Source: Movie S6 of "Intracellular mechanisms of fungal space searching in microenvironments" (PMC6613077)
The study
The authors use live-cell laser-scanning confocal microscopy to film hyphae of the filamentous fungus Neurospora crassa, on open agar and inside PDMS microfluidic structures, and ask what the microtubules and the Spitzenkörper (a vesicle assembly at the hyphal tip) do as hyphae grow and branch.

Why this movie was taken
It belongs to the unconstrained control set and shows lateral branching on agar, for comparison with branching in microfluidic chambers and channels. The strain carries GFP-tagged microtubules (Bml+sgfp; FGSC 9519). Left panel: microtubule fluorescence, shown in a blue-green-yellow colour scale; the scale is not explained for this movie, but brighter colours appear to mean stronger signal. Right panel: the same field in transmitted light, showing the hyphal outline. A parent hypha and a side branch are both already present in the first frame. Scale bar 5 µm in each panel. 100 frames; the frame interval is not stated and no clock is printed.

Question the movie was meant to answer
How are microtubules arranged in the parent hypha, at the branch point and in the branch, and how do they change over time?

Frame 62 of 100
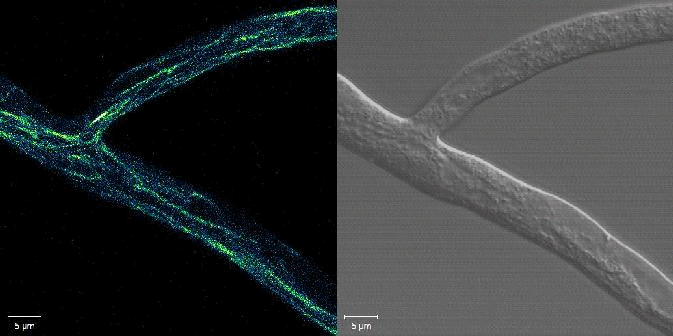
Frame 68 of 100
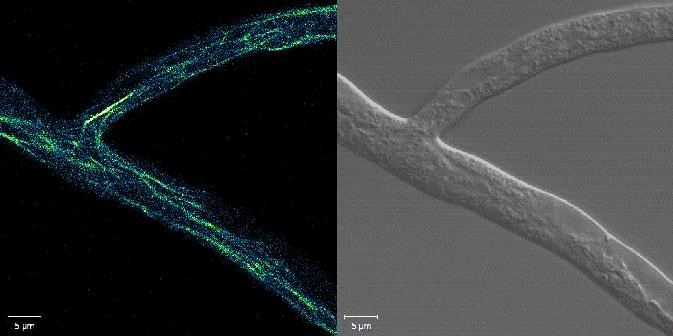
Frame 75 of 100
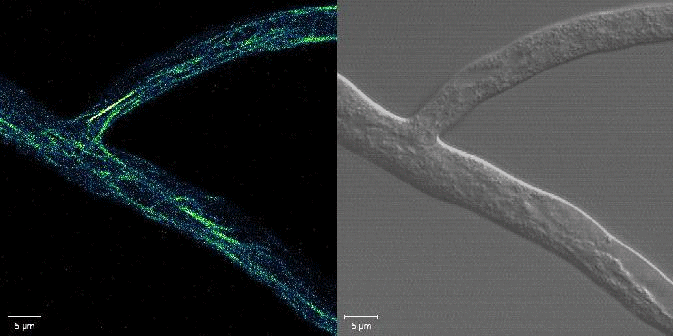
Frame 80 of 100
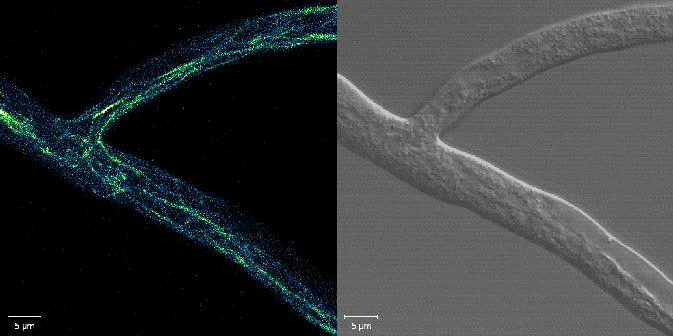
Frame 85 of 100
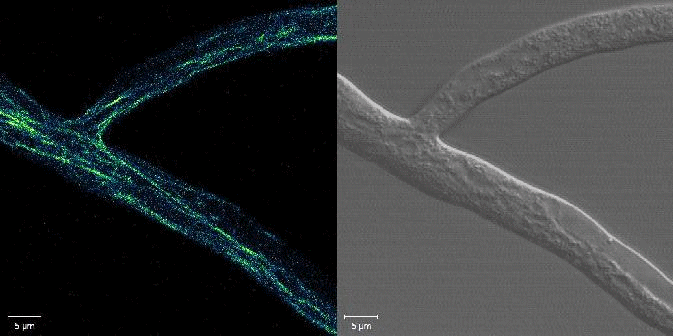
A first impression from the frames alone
The neck bundle elongates at both ends, holds, then shrinks to a bright central remnant, as a mitotic spindle could do. Seen: a short, very bright, straight bar appears around frames 59-60. It reaches about 8 µm by frame 68, gaining length at both ends, and holds that length to about frame 77. It then loses first the branch-facing end and then the parent-facing end, and leaves a roughly 2-3 µm bright core still visible at frame 100. By eye, the core at frame 85 lies near the midpoint of the frame-77 bundle. The notes read this as zippering, growth or sliding of cytoplasmic bundles. Inference: the sequence also resembles spindle elongation followed by a persistent midzone, or any bundle with a protected antiparallel overlap at its centre. Against a spindle, the bar seems joined to the parental bundle near frame 59 and moves quickly into the branch before elongating. A spindle caught at a branch neck, or a stable overlap that outlives most other tracks there, would each change how this array is interpreted.

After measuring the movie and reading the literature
Branch-neck microtubule bundle lengthens, then shrinks to a core
At the base of one fungal side branch, two successive bright microtubule cables each roughly doubled in length and shrank back to about 4 µm; they look more like ordinary cytoplasmic bundles than dividing-nucleus spindles, though no nuclear label settles it.

What could not be tested comes first: there is no nuclear label, polarity or crosslinker marker, and no z-stack. In S11, the only other branching movie opened, no such bar appeared in 13 of 54 frames viewed.

The bar is real (n = 1). It measures about 4 µm at frames 60-62, about 9 µm at frame 68, holds to frame 77, and is back near 4 µm by frame 82. Drift, bleaching and clipping do not explain it. The first reader needs three corrections: the branch end gains 4-5 µm and the parent end only about 1 µm; the two ends shorten in overlapping periods; the remnant is nearer 4 than 2-3 µm, with unreliable tracking in several frames after 85.

An earlier bar at the same neck did much the same: 3.5-4 µm, then about 6.5, then about 4 µm, gone by frames 52-53. Lengthening then shrinkage is thus 2 of 2, at a strict threshold. A core lasting to the end is 1 of 2, and clear carriage into the branch is 1 of 2.

Is the remnant the original segment? My first test was circular, since I aligned frames with the core's own drift. With independent drifts, the core's positions fall between predictions for 0.10 and 0.15 µm per frame and do not fit 0.20-0.25. Its path is smooth but stalls at frames 76-83. Identity is likely but inferred, and a protected mid-bundle zone predicts nearly the same positions.

The best reading is a cytoplasmic bundle. The bar starts continuous with a parental bundle, signal along it rises and falls with length, and a bent, networked bar behaves similarly. A spindle remains possible: astral microtubules occur in this fungus, the compact spindles in Fig. 2A may be pre-anaphase, and the parent end shrinks slowly. If the interval is about 2 s, from two by-eye matches to Fig. S10, branch-end growth approaches the published 27.96 µm/min, but shrinkage of about 24 is well below 58.24 µm/min. A bundle rising into focus is not excluded either.

The source shows this structure in Fig. S10 as a microtubule entering the branch, possibly linking two different bars. It does not describe the length changes in any passage read. Bundles, movement of the array as a unit and fast dynamics are already published for N. crassa. What is left is a small new case: the length history of two bars at one neck. Tubulin with histone and EB1 labels, in z-stacks at a stated interval, would decide.

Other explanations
Mitotic spindle, about 0.10. For: straight, very bright, central persistence; N. crassa spindles can carry apparent astral microtubules, so thin tracks at the ends do not exclude one; the parent end's shrinkage (about 0.28 µm/frame, about 0.15 after drift) would be only about 4-8 µm/min at 2 s/frame, not far from fission-yeast anaphase shrinkage (3.55). Against: continuity with a parental bundle at f59; branch-end growth about 0.7-1 µm/frame; signal added rather than thinned; a bent, networked bar doing the same. Spindles marked in Fig. 2A (2 of 2) are compact, about 1-2 µm, but may be pre-anaphase, so size alone is weak. No anaphase rate for N. crassa was found; the yeast comparison is cross-species.
Bundle tilting or rising into focus, about 0.15 as main cause. For: single plane, several-micron flanks appear within a few frames. Against: held for about 10 frames, unequal ends, second example. Not excluded.
Lateral zippering or crossing of neighbours onto the line: included in the best reading and not separable from end growth.
Drift, bleaching, clipping, splices: rejected.

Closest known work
Nearest: PMC6613077 (source; opened): the same neck structure shown moving into the branch; what is left as new is its length history in 2 bars and a lasting core in 1.
PMC3741187 (opened): N. crassa bundles; microtubules 'move as a unit as hyphae are extending', small ones in both directions; growth 27.96, shrinkage 58.24 µm/min; spindles labelled. So transport, bundling and fast dynamics are known; no neck-bar history.
PMC5133687 (review; opened): tubulin-GFP networks with bundles, mixed polarity at tips. It cites Mouriño-Pérez 2006 on microtubules in growth and branching, the likeliest paper to hold a similar case, which I did not read.
PMC9018073 (opened): fission-yeast anaphase with stable midzone and dynamic distal parts; a spindle, slower.
PMC2996303 (abstract only): interphase bundles and Ase1 in fission yeast.

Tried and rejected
My first alignment of remnant and founder used a drift fitted to the core itself (circular); replaced by independent-drift predictions, which bracket but do not prove identity. Granule drift overall (0.15-0.25) exceeds the core's, and at 0.20-0.25 it predicts 6.5-7.6 µm at f84 against 4.86 seen, so the core is not passively fixed to granules. Off-axis GFP correlation gave inconsistent, partly negative drift. The by-eye 6-7 µm for the earlier bar was re-measured: supported at the strict threshold, not at the loose one. The 2 s interval rests on two by-eye panel matches; if true, branch-end shrinkage is about 24 µm/min, under half the published 58 µm/min, and the parent end is slower still, both against simple single-microtubule depolymerisation. Colour map not inverted; sums are relative and can include neighbours.

